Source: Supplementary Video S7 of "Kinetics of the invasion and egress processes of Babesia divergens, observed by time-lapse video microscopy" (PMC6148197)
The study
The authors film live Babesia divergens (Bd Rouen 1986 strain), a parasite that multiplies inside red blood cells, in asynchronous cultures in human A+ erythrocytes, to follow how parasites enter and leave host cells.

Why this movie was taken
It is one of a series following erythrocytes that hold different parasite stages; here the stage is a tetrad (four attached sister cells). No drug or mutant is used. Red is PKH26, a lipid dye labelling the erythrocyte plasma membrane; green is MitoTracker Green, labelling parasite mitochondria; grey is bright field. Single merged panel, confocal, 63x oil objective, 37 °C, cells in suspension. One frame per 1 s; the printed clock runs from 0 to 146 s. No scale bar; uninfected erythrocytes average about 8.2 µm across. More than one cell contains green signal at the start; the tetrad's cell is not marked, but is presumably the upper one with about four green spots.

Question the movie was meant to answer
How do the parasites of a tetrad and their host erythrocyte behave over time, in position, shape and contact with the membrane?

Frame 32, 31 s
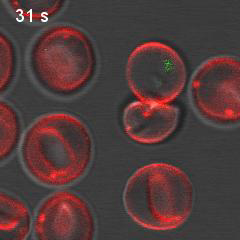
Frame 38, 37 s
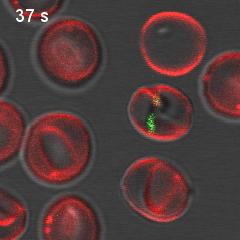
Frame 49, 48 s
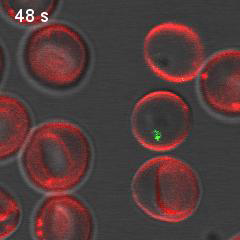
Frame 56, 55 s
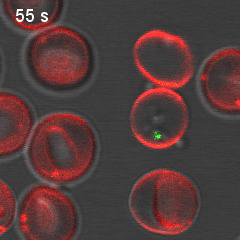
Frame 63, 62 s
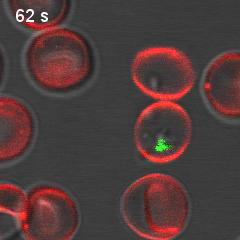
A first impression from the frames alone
A parasite count is compatible with invaders passing through or backing out while the resident pair stays. Seen: the recipient starts with two signals and is joined by one, perhaps two. A body then leaves at the lower right at 52-55 s and shows MitoTracker at 58 s, another sits outside the upper left from 50 s, and two PKH26-poor signals remain inside at 116-137 s. Inference: two residents plus two invaders equals two inside plus two outside, so those outside may be the invaders. Brief entry and exit (traversal) by a merozoite would also explain the leak. A resident could equally have left with an invader staying; one plane cannot settle the count.

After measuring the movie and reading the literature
Parasites leaving a neighbour cell may never have entered
In one red blood cell that already held parasites, newcomers from a neighbour pressed in and the cell changed as if it leaked; the bodies later seen outside it are better explained by a failed entry and by a parasite gliding over the cell than by parasites passing through, but one optical plane cannot prove this.

What cannot be tested comes first. This is one cell in one optical plane; which side of the membrane a body lies on, and whether contact caused the damage, were not tested.

When the tetrad leaves its cell at 28-32 s it does so against an infected neighbour, which shows two resident signals through the first 28 frames. At frame 30 a third, PKH26-rich signal sits in a fold at its top and is seen on and off until frame 45. The neighbour loses its internal red haze within one frame, and later its interior bright-field contrast. Edge contrast and halo did not fall, so lysis is likely rather than shown, and the neighbour could have been starting its own egress.

The first reader's sightings are real: a body outside at upper left, one at lower right, and two PKH26-poor signals inside late. Did parasites pass through?

The upper-left body fits backing out. The red-associated signal is last seen at 0.54 R, -97 degrees in frame 45; a body appears at 1.03 R, -103 degrees in frame 50 and moves out to about 1.2 R. In S2 the successful invader keeps a red coat (103-173 against 45-66; Fig 2); none is seen here after frame 45. Against this, a coated parasite out of the section would be invisible, four frames are bridged, and the outer body later shifts some 70 degrees round the cell.

The lower-right body does not establish an exit. It crosses the rim with no MitoTracker (excess -7 to 3, frames 50-58) and lights up outside in frame 59. Bright field shows bodies above, in or below the cell alike. In S6 a grey body goes rim to rim across an infected neighbour that looks unharmed, in about 4 s, and turns green beyond the far side (by eye). In S1 one merozoite folds two cells deeply in turn and re-emerges, both keeping their contents. Apparent passage therefore needs no traversal. Of two infected neighbours contacted (S6, S7), one changed.

The count cannot decide: other bodies at frames 35-37 and 53-62 let several bookkeepings balance, and a resident may have left.

The paper shows these frames in Fig 4b without mentioning the neighbour, and states that parasitised cells were not seen to be invaded. The nearest opened result is P. yoelii, where targeted cells lyse with the merozoite still attached; abortive invasion with lysis is also known in P. falciparum. What is left as new is one B. divergens event on an already infected cell.

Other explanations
1. True traversal, about 10%. For: body emerges opposite the contact and the host changes. Against: no in-plane exit; the S6 and S1 pictures arise with cells that look intact; haze loss began at first contact, about 20 s before the supposed exit. The S6 picture does not strictly exclude traversal with resealing. 2. A resident left through a damaged membrane and an invader stayed, about 25% for the lower-right body. For: only one lit spot in frames 46-62; the cell changes resemble egress in the paper. Against: one red-poor spot is lit throughout and both late lit signals are red-poor. 3. An unrelated free merozoite, about 10%; a green one from elsewhere is at lower left in frame 72. 4. The recipient began its own egress at the same time, rather than being lysed by the newcomer: about 35%, not separable here from attack-induced leakage. 5. Noise, drift or repeated frames: rejected; all consecutive frames differ (mean difference 4.5-10.0) and bodies persist. Rivals overlap because two bodies are explained.

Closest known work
Nearest: PMC3515438, P. yoelii time-lapse (opened, passages): most targeted cells lyse and the merozoite's apical end stays attached to the lysed membrane; same pairing of attempted entry, lysis and attached parasite; differs in genus, and those targets are not described as already infected. PMC6148197 (opened): same movie; reversible contacts with deep depressions, failed invaders stuck outside; does not describe the infected neighbour. PMC7723409 (opened, passages): abortive invasion with rapid host lysis in P. falciparum lacking SUB2, and rare ghosts in controls; differs in genus and mutant. PMC3323635 (opened, passages): gliding of B. bovis merozoites; supports surface movement. PMC7565898 (opened, no match for re-invasion terms). Left as new: one B. divergens event in which the attacked cell was already infected.

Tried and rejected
Closing a parasite count: two residents plus three released merozoites gives five, and two inside, one outside, one that swam off and one dark free body at frames 36-37 also gives five; unlit grey bodies, flickering signals and merozoites from elsewhere make this non-unique. Bright-field halo SD (11.7-21.8, no clear step) and edge contrast (7-16 before, 12-20 after) did not show lysis; only interior-minus-background and the red haze changed in the expected direction. The lower-left cell (frames 69-146) as the next victim of the escaped merozoite: timing fits, identity not traceable. Automatic listing of bright-field bodies was dominated by rim fringes; only strong tracked bodies are quoted. The automatic S6 listing printed only to frame 21, so the S6 crossing rests on a check by eye.

